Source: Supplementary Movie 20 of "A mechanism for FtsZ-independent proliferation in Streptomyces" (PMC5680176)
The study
The authors delete ftsZ, the gene for the tubulin-like protein that directs cross-wall formation in bacterial division, in Streptomyces venezuelae, a bacterium that grows as branching hyphae from their tips. They film how wild-type and mutant mycelium respond to mechanical or enzymatic damage.

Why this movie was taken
It is example 1 of the lysozyme-pulsing experiments on the ΔftsZ mutant. Mycelial fragments were loaded into a CellASIC ONIX microfluidic chamber and grown in TSB medium at about 32 °C. Four pulses of lysozyme, which digests the cell wall, were given during the time lapse (two at 10 µg/ml, then two at 100 µg/ml; 20 min at 10 psi), with lysozyme-free medium between pulses. The frames at which pulses occur are not marked. Single greyscale panel, apparently phase contrast, with no fluorescent marker; in the paper's terms hyphae are phase dark when intact and phase pale after lysis. One image every 5 min, 217 frames (about 18 h if none are omitted). No clock or scale bar; the dark squares are not labelled.

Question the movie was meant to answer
What happens to ΔftsZ mycelium, and to its different parts, during and after intermittent lysozyme exposure?

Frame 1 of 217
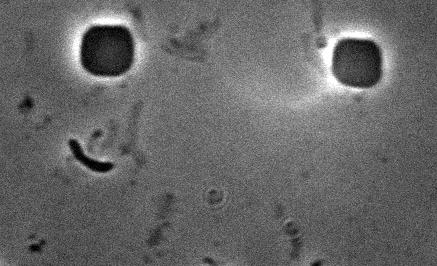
A single fragment of ΔftsZ mycelium is starting this experiment intact. It is a short, gently curved rod with no visible branch, uniformly phase dark from end to end, so its envelope is probably holding in dense cytoplasm under turgor.

In Streptomyces generally, hyphae extend at their tips, where DivIVA-centred complexes direct new peptidoglycan synthesis, and new tips emerge from the side walls as branches. The older lateral wall is comparatively inert. Wild-type vegetative hyphae are partitioned at intervals by FtsZ-dependent cross-walls, which leave the compartments joined but can limit how far damage spreads. Without FtsZ those cross-walls are missing, so a branching mycelium could behave as one continuous compartment, unless membranes or some other barrier can seal it.

Lysozyme cuts the glycan strands of peptidoglycan. Where the weakened wall can no longer resist turgor, the hypha should burst and lose its contents, turning phase pale. The pulses therefore ask whether one breach kills the whole mutant mycelium, or whether some parts stay sealed and resume growth once the enzyme is washed out.

One frame cannot show growth, or whether this fragment's ends are active tips or healed breaks. The fainter specks nearby may be debris, and the dark squares are probably chamber supports.

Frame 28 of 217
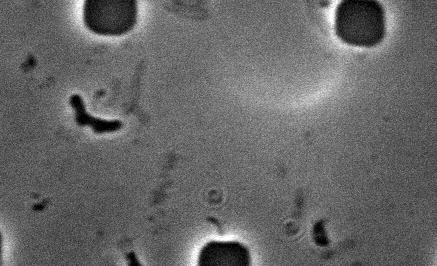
The fragment has come out of its lag and is adding new wall, still as one intact compartment. Over about 135 min it elongates only modestly, but from roughly frame 15 onward it becomes lumpy and more sharply bent. By frame 28 it has two swellings on the outer side of the bend, with a shallow notch between them, and a rounder upper end. The swellings are probably new growth zones, where DivIVA and the peptidoglycan synthesis machinery have gathered to start side branches; in other Streptomyces work, branches often emerge from the convex side of curved hyphae. None has yet become a tube.

Lysozyme-softened wall yielding to turgor could also bulge, and without pulse marks that cannot be excluded. The gradual change, with slight lengthening, favours regulated outgrowth. The whole fragment stays phase dark, so there is no sign of lysis. The notch is only a contour and does not show a cross-wall.

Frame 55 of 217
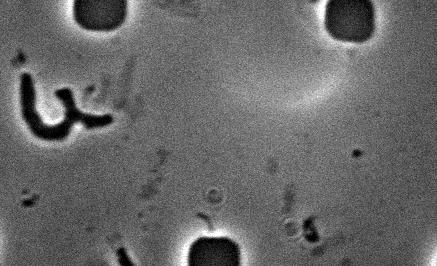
The mycelium has established a dominant growing tip. The swelling nearest the bend becomes a bud by frame 33 and a true side branch by about frame 37. It then curves round and is now longer than the original fragment. The branch gains more length per frame late in the interval than early on, while the old arms barely extend. Polarised wall synthesis, presumably directed by DivIVA at this tip, is therefore taking most of the growth, probably fed by cytoplasm shared with the rest of the fragment. The upper old end has begun to push out a short sideways knob, perhaps a second tip.

Sustained tubular extension makes lysozyme bulging an unlikely origin for this branch. The other swelling has not grown out, so my suggestion that both were branch sites holds for only one.

All parts stay phase dark, so there is no sign of lysis. Either no pulse has come yet, or one left no visible damage.

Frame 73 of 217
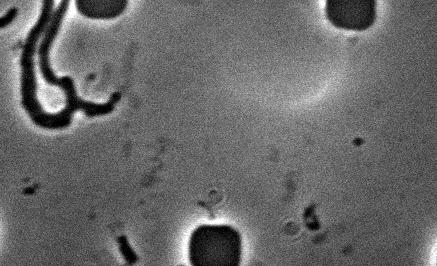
The mycelium has moved from one dominant tip to several active ones, with no sign of lysis. The knob on the upper old end does become a second tip: by frame 58 it is a thin outgrowth, and by frame 61 a tube that turns to run beside the first branch without visibly joining it. Both tips have left the view by frame 70, the first by about frame 67, so polarised extension has quickened greatly compared with the first hours. By frame 73 the other old end is pushing out a narrow, angled knob, probably a third tip.

New DivIVA-directed growth zones are probably forming as the shared cytoplasm expands, while the older walls between them hardly lengthen. The mycelium gets this far without FtsZ, so tip growth and branching do not need division. Everything visible remains phase dark, and this vigorous growth suggests no effective lysozyme damage yet. Another hypha enters beside it at frame 73; a wider view of the same field (Supplementary Movie 21) shows that it is the tip of a separate, neighbouring fragment.

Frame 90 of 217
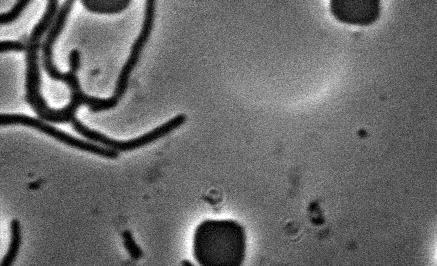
The mycelium is multiplying its growth sites while its older walls stay almost fixed. The third tip is now confirmed: the narrow knob on the old end becomes a tube that leaves the view by frame 84. A further branch buds from the convex side of the first branch's base at about frame 76, starts slowly, then lengthens steadily from about frame 81. Newer buds follow, one from the outer flank of the first branch by frame 84 and one from the elbow of the upper old end by frame 87.

DivIVA-directed wall synthesis has therefore probably been set up at several lateral sites, and growing tips do not prevent branching close behind them. One connected cytoplasm could supply them all, but phase contrast cannot show continuity. A second hypha also enters and runs alongside the newer branch, without visible fusion. The wider view of this field (Supplementary Movie 21) shows that it is a side branch of the neighbouring fragment, so two separate mycelia now lie side by side here.

All these hyphae remain phase dark and extending, so there is still no sign of lysozyme damage about 7.4 h in.

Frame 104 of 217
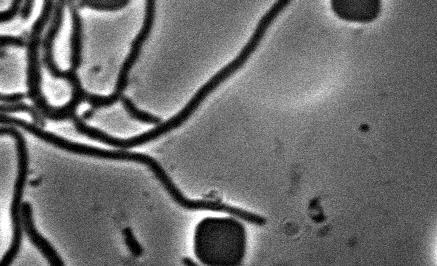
The mycelium is filling its space by branching from older wall behind the leading tips. The elbow bud becomes a tube that runs up toward the nearest support by about frame 95. A new bud appears on the third-tip hypha's elbow at about frames 95-97 and reaches the longer branch by frame 104, without visible fusion. Another small knob emerges from the old end by frame 104. Wall that had stopped lengthening can therefore restart polarised growth. In S. coelicolor most new branches start where an advancing tip left a small DivIVA focus behind on the side wall [PMC3297577], so these sites were possibly marked long before they grew out; again, some of these are on the outside of bends.

The longer branch extends steadily and leaves the view by frame 102. The neighbour's hypha turns beside a chamber support and keeps extending, so obstacles redirect its tip rather than stop it. More hyphae arrive from the margins.

At about 8.6 h, no hypha shows clear lysis. One paler tip squeezed in beside the first branch has just grown there and is probably out of focus.

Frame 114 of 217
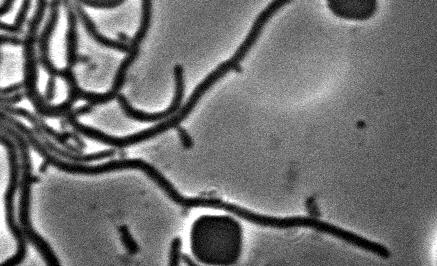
The mycelium keeps extending its leading tips while it branches more densely behind them. The elbow branch from the third-tip hypha reaches the longer branch, is deflected along it and then, from about frame 109, curves away, so contact redirects this tip without visible fusion. Opposite that contact, a side branch emerges by frame 109, probably from the longer branch, and another bud appears farther out by frame 114. Inside the closed loop of the original mycelium, a bud appears by about frame 111 and nearly spans the gap by frame 114. Even the oldest walls can probably still recruit DivIVA.

The lower hypha's tip advances steadily. The upright knob behind it is not clearly a branch, because loose material already lay there and the passing hypha probably pushed it aside.

Incoming hyphae crowd together and bend this hypha's rear portion. Some look pale, but they keep lengthening, so overlap or defocus is likelier than lysis. At about 9.4 h, lysozyme damage is still not evident.

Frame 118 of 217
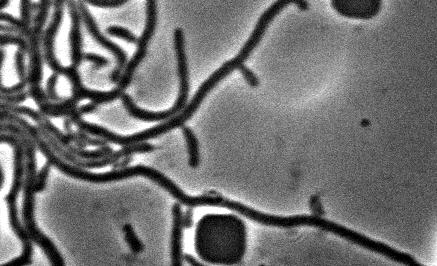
The mycelium is still expanding by tip growth, and buds set up earlier are now becoming true branches. The side branch opposite the contact site roughly doubles in length, the bud farther out becomes a short tube, and another branch appears near the upper support by about frame 116. The parent walls between them barely lengthen, so growth probably remains confined to DivIVA-marked tips. The lower hypha's leading tip leaves the view by frame 116, while the knob behind it does not lengthen, which further supports loose material rather than a branch.

Contact continues to steer tips. One that abutted a neighbouring hypha turns and runs down beside it from frame 116. The hypha beside the lower support reaches the lower hypha at about the same time and then shows a small side projection, either a deflected tip or a new bud.

The crowded bundle looks paler and more tangled, but a tip advances out of it by frames 117-118. Stacking out of focus remains likelier than lysis, and at about 9.75 h no effective lysozyme damage is evident.

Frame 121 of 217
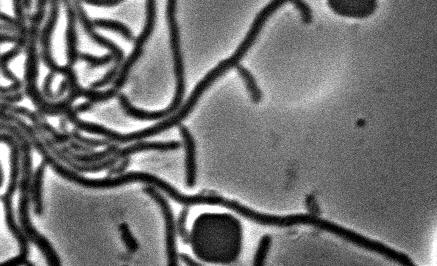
At about 10 h the mycelium is still extending from many tips, and in its crowded core those tips increasingly meet other walls and turn. The tip leaving the bundle advances fastest, coming close to the side branch by frame 121 with a narrow gap still between them. Once free of the stack it is solidly phase dark, which supports overlap and defocus over lysis. The two newer outward branches and the one by the upper support lengthen more slowly, and the redirected upward branch leaves the view.

The hypha beside the lower support has bent along the lower hypha by frame 120. The projection beside it lengthens separately, squeezed against the support, so it was a bud rather than a deflected tip. Within the original loop, the inner branch curls into a near ring. Turgor-driven growth at DivIVA-marked tips probably continues while stiffer neighbouring walls steer it; no fusion is visible.

Another hypha enters past the support from frame 119. There is still no evident lysozyme damage.

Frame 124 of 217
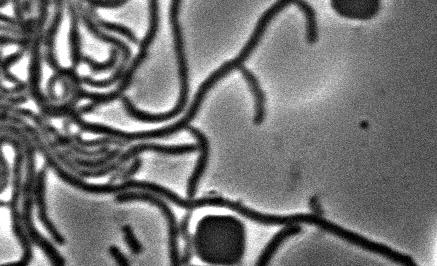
The growing tips are now pushing on neighbouring hyphae hard enough to bend them, still with no sign of lysis at about 10.25 h. The tip leaving the bundle presses against the side branch from frame 122 and bows it outward. Meanwhile the side branch's own tip lodges against the lower hypha by frame 123, so it is probably held at both ends as it buckles. This force probably comes from turgor and continued wall insertion behind the tip, and implies an intact, pressurised envelope.

Where tips can slide, they turn instead. The hypha beside the lower support lengthens back along the lower hypha, and the one past the support meets that hypha by frame 123 and begins to follow it. The two outward branches keep lengthening in open medium, and a second tip emerges from the bundle, again favouring growth over damage there. No fusion is visible.

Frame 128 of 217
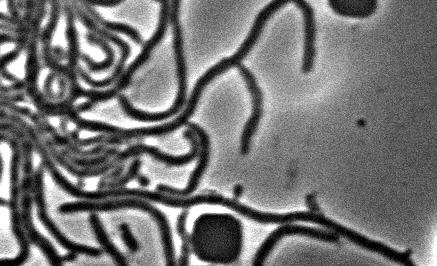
The trapped tips are turning and growing out of their contacts, and the mycelium is still adding branches, with no sign of lysis at about 10.6 h. The side branch's tip, which I described as lodged, was held only briefly: by frame 126 it turns back along the lower hypha and lengthens there. The bundle tip that was pushing on the side branch buckles from frame 125, then curls up along its inner face toward its base. Continued wall insertion behind a blocked tip probably forces the tube to bend, until the tip slides off and the growth zone follows the new surface. No fusion is visible.

New buds emerge from lower-hypha wall near the support, clear by frame 128, and farther out near the view's edge. A small knob also appears beside the bundle's second tip, probably a bud. Both outward branches and the hyphae alongside the lower hypha keep lengthening, so turgor and tip synthesis appear intact. The upright knob still does not lengthen.

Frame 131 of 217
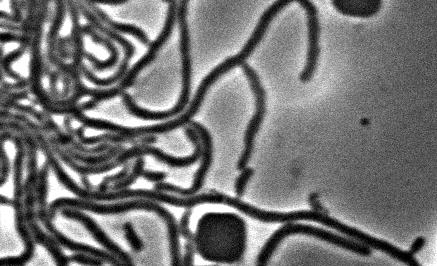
At about 10.8 h the new buds are proving to be active branches, but the outward branches may just have stopped. The lower-hypha bud near the support becomes a short tube growing straight at the nearer outward branch, which is descending toward it. The two tips meet by frame 130 and start to slip past each other by frame 131. They show no visible fusion, and they belong to two different mycelia, so each has its own growth zone and is simply deflected. Both outward branches lengthen without slowing up to frame 130 and then gain nothing by frame 131; a single frame cannot separate a pause from an arrest. The bud near the view's edge also lengthens, and the bundle knob is now confirmed as a branch.

The hypha growing back along the lower hypha reaches the upright hyphae at frame 129, then turns down beside them. The one past the support keeps following the lower hypha. Another tip emerges from the pale bundle; continued growth there again argues against lysis.

The upright knob remains unchanged. Lysis is still not evident.

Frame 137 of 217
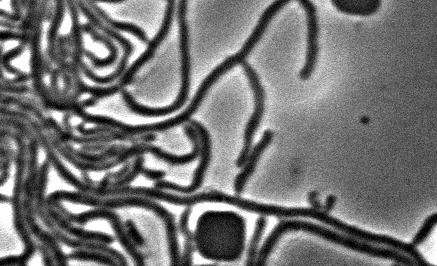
At about 11.3 h tip growth in the whole of this mycelium has shut down, and it did so almost at once. Both outward branches grow steadily up to frame 130 and gain nothing afterwards; in the wider view (Supplementary Movie 21) other followed tips of the upper network, far outside this view, stop at the same frame. The curled bundle tip and the side branch's turned tip also hold their positions. The lower hypha, which belongs to the neighbouring fragment, carries on: its bud near the support slides along the stalled outward branch and extends well beyond it, stopping only at about frame 136. The edge bud leaves the view, and a new bud appears beside the unchanged upright knob. The hypha tracking the lower hypha also advances, and another reaches it beside the support.

Because other mycelia sharing the same medium still grow, starvation or uniform lysozyme inhibition is unlikely. Arrest of widely spaced tips within about 5 min fits a signal shared through one continuous cytoplasm, such as a fall in turgor or membrane potential after a breach, but this is a guess, and an unmarked pulse may have triggered it. The stalled hyphae stay phase dark, so lysis is not evident.

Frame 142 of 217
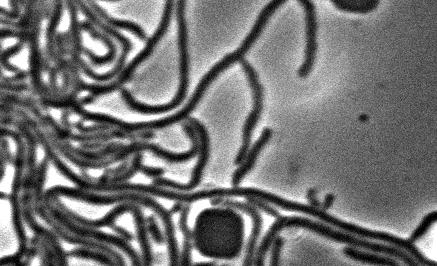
At about 11.75 h the neighbouring fragment's mycelium has arrested as well. The lower hypha's bud near the support, which had been sliding past the stalled outward branch, has not lengthened since about frame 136, and neither has the small bud beside the upright knob. In the wider view (Supplementary Movie 21), a tip of the same neighbouring mycelium on its far side stops at that same frame, about 30 min after the first mycelium. The longer branch's tips also stay put. All remain phase dark, so these hyphae have stopped inserting wall at their tips without visible lysis.

Hyphae underneath keep growing. The one beside the support meets the lower hypha by frame 139. One process then extends back between wall and support, while another points the other way. The lower hypha is pushed outward there, so the advancing tips are still under turgor. A tip also advances from the view's edge beneath the paired hyphae.

Two separate mycelia have thus each arrested as a unit, at different times. A loss of turgor or tip function spreading inside each connected cytoplasm would explain this, perhaps after lysozyme opened each one somewhere. The growing hyphae come from other fragments, as the wider view shows.

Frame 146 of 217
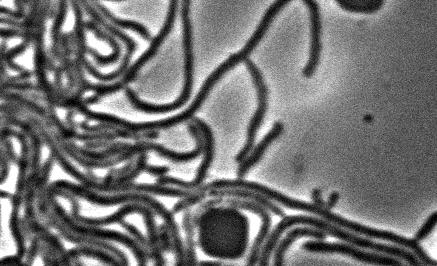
At about 12.1 h the split persists: the upper hyphae and the lower hypha's branches stay arrested, while the hyphae beneath remain under turgor and keep growing. Tips following the support push into the gap between it and the lower hypha. They fill it by frame 146 and apparently start down the support's far side. This wedging lifts the lower hypha outward, carrying and tilting its stalled bud with hardly any lengthening, so that movement is passive. The intact but arrested wall evidently still bends when a neighbour pushes.

Beneath the paired hyphae, one tip advances steadily from the view's edge. The short process opposite it curves over by about frame 144 and runs beneath the pair, so the two now pass side by side without visible fusion. Growth this close to arrested tips again argues against nutrient shortage; these hyphae belong to other fragments, so they do not share the arrested cytoplasm.

The stalled hyphae are still phase dark. The grey, packed hyphae around the support are probably squeezed and overlapping; lysis there is not evident.

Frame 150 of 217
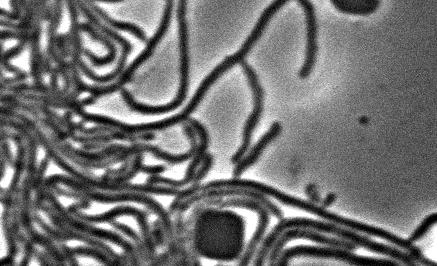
At about 12.4 h the arrested and growing mycelia remain distinct. Both outward branches, the lower hypha's bud near the support and the bundle's small side branches gain no measurable length, yet all stay phase dark, so their tips have probably lost polarised growth without emptying.

Hyphae beneath still have working tips. The tip advancing below the paired hyphae passes the oppositely directed process, and by frame 148 it turns down out of view, following the curve of its neighbours; the opposing process also lengthens. From frame 148 a short process appears where the side branch meets the lower hypha, and extends up along the side branch by frame 150. It is probably a growing tip squeezing out of that contact, though a kink pushed into the arrested branch is possible.

Around the support, hyphae pack closer and the gaps narrow, consistent with continued growth under turgor. The greyness there still fits stacking; lysis is not evident.

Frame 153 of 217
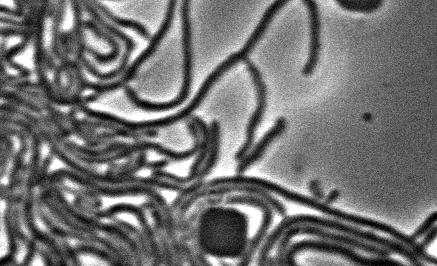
The hyphae beneath keep extending while their arrested neighbours stay still, at about 12.7 h. The short process at the contact between the side branch and the lower hypha advances in every frame. By frame 153 it is a straight, phase-dark tube that runs up alongside the side branch and ends free. This makes it a growing tip, so the kink I allowed for last time is now unlikely. It is probably driven by turgor and DivIVA-directed wall synthesis, with the stalled side branch serving only as a surface that guides it. Which hypha it comes from is hidden in the contact.

Near the view's edge, a second hypha appears beside the upright process on the lower hypha from frame 152, so growth continues there too. In the upper bundle, a curved hypha becomes distinct at frame 153; either tip growth or displacement by its neighbours could explain this.

The outward branches and the stalled buds gain no length but stay phase dark. They have therefore neither recovered nor visibly lysed, and active growth close by again suggests separate cytoplasm.

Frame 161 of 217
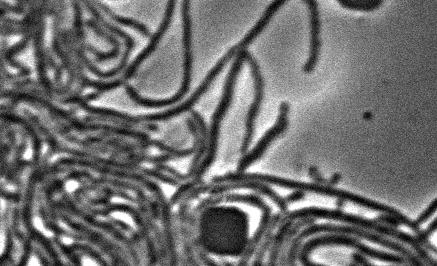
At about 13.3 h, one arrested tip is recovering while the hyphae around it begin to fail. The lower hypha's bud near the support, which had stalled for more than an hour and a half, has a narrow new tip from about frame 158, and it turns upward and lengthens to frame 161. The outgrowth is thinner than the arrested end, so polarised wall synthesis was probably re-established, perhaps with freshly assembled DivIVA. Arrest was therefore reversible here: either the stress has eased or this bud has become sealed off from its parent, and the frames do not yet decide.

Both outward branches still gain no length. They and the longer branch have become about a tenth narrower since they stopped and are starting to pale, which probably reflects slow loss of turgor or contents. The bud does the opposite and darkens.

The tube from the contact with the lower hypha grows quickly, meets the longer branch by about frame 157, and follows it to the base of the nearer outward branch, without visible fusion. From frames 157-158, short processes cross the gap beneath the lower hypha, probably new branches, though which wall they come from is unclear.

Hyphae beside the support pack into tighter whorls. Some look paler, but crowding and defocus still prevent calling it lysis.

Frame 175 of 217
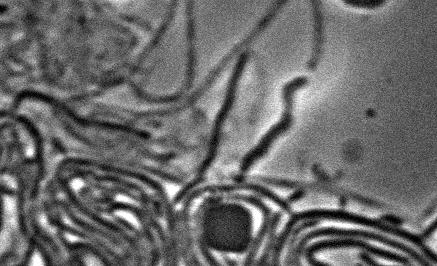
The arrested mycelia are now lysing, while the recovered bud stays alive. Between about frames 163 and 175 (to about 14.5 h), the longer branch, both outward branches, the lower hypha and much of the upper bundle fade together to pale outlines. The nearer outward branch almost vanishes. Defocus cannot explain this, because adjacent hyphae stay dark and sharp. One breach is seen: at frame 171 a round grey body appears at the tip of the small bud beside the upright knob as that bud fades, probably expelled cytoplasm. In the wider view (Supplementary Movie 21) similar bodies appear at several tips from about frames 162-164. Tips therefore burst at many places, and the fade over tens of minutes suggests contents draining through long connected stretches. Lysozyme is the likely cause.

The recovered bud stays phase dark down to its base on the paling lower hypha, and its tip lengthens and turns outward, so it keeps turgor. Some barrier made without FtsZ must seal it, probably a cross-membrane: S. coelicolor lacking FtsZ forms these without any cross-walls, and in the wild type many block cytosol exchange [PMC4909990].

The straight tube, one hypha in the bundle and most hyphae around the support are still dark at frame 175, but apart from the bud most growth there has stopped since about frame 162.

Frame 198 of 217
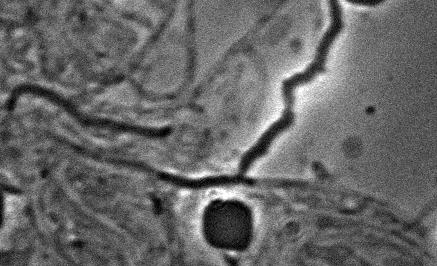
Nearly all the remaining mycelium has now lysed, and regrowth comes from rare sealed fragments. The packed hyphae on one side of the support fade first (by frame 179), then the straight tube (frame 183), then the hyphae on the other side (by frame 187). These hyphae, which belong to other fragments than the first two to lyse, had also stopped growing before they paled. Lysozyme breaches probably emptied them, each through a connected cytoplasm undivided by cross-walls. Another expelled body lies beside the longer branch's ghost by frame 183.

The recovered bud stays dark and extends steadily, leaving the view by frame 198. From about frames 176-178 its base also sends out a process that grows the opposite way along or inside the lower hypha's ghost, and by frame 198 there is a short stub on the other side. Resealing near this branch point has probably left a closed, turgid compartment that sets up new DivIVA-directed tips.

The surviving bundle hypha also lengthens slowly. The short dark rod exposed beside the support is probably not a survivor of this lysis: it matches a fragment that lay there without growing from early in the movie and was pushed aside as the hyphae packed in.

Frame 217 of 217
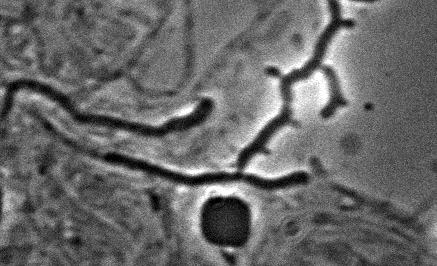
By the end, about 18 h, the sealed fragment is rebuilding a branched mycelium among ghosts that never regain density. It derives from the neighbouring fragment's lower hypha; of the fragment first in view, only ghosts can be recognised here. The process extending along the lower hypha's ghost lengthens steadily, and the stub opposite becomes a stout tube. Their close fit to the ghost suggests regrowth inside the old wall; the ghost ahead of the stub is separated from it by frame 211, perhaps broken by the advancing tip.

The recovered bud's hypha branches too: an outer bud appears by frame 201, turns back and forks by frame 217, another emerges from the opposite elbow by frame 211, and several smaller buds follow. DivIVA-directed growth sites are therefore probably multiplying again, supported by restored turgor. The surviving bundle hypha, whose origin is hidden in the stack, lengthens at both ends, with one end thick and upturned, perhaps because its wall is still abnormal.

Loss of FtsZ thus leaves most mycelium open to lysis, yet rare parts reseal, presumably with FtsZ-independent membranes, and regrow.

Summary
These *S. venezuelae* mycelia grow by inserting wall at hyphal tips, probably directed by DivIVA, and branch from older walls; without FtsZ they lack normal cross-walls. One phase-dark fragment stayed short for about 2 h, formed a side branch by 3 h, and by 6-10.8 h was a multiply branched mycelium. A wider view of the same field (Supplementary Movie 21) shows that it was joined by hyphae of separate fragments, including the lower hypha, a branch of a close neighbour. Tips steered around one another without visible fusion.

At about 10.8 h (frame 130) the followed tips of the first mycelium stopped together while still phase dark; those of the neighbour stopped at about 11.3 h (frame 136). Hyphae of other fragments grew on until about frame 162. From about 13.5 to 14.5 h the longer branch, outward branches, lower hypha and much of the upper bundle faded to ghosts; packed hyphae beside the support followed by 15.5 h. Bodies expelled at tips, one in this view at frame 171, show that at least some hyphae burst there. Draining through undivided cytoplasm probably spread the loss.

One lower-hypha branch restarted at about 13.1 h and stayed dark. By 18 h it and its base had grown in several directions and branched among ghosts.

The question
The movie answers partly. ΔftsZ mycelium grows and branches (frames 1-130), then long connected stretches lyse, nearly all by frame 187, while rare parts survive. The lower-hypha bud remains dark beside its paling parent (frames 161-175), then its base regrows along the ghost (frames 176-217); one bundle hypha also lengthens. Damage can therefore spread widely, yet some compartments seal without FtsZ. Unmarked pulses prevent linking arrest, lysis or regrowth to a dose. Phase contrast does not show the seals; cross-membranes are my inference, supported by *S. coelicolor*, where they form without FtsZ and can block cytosol exchange in the wild type [PMC4909990]. There is no wild-type comparison here.

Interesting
First, tip arrest is shared within a mycelium and comes well before lysis. Widely spaced tips of one fragment stop within about 5 min, those of its neighbour 30 min later, and fading follows only 2.5-3 h after each arrest (frames 130-175); meanwhile the stalled hyphae narrow by about a tenth. Loss of turgor or membrane potential through a common cytoplasm would explain this. The synchrony is clear; its cause is a guess. Logged pulses with a DivIVA-fluorescent protein and a membrane-potential dye could test it.

Second, the surviving compartment sits at a branch junction, and regrowth follows the parent's ghost both ways (frames 176-217). Branch bases may be favoured sealing sites, and new tips may grow inside old wall. The site preference is a guess from one case; growth inside the ghost is likely but unproven. Membrane dye, DivIVA reporters, fluorescent D-amino acids and survivor mapping across many fields would help.

Third, the regrown hypha carries closely spaced short buds and forks, unlike the long smooth hyphae before damage (frames 104 and 217). Polarity control may be altered after wall damage. I am moderately sure of the difference, less of the cause. Branch spacing could be compared with mock-pulsed controls.

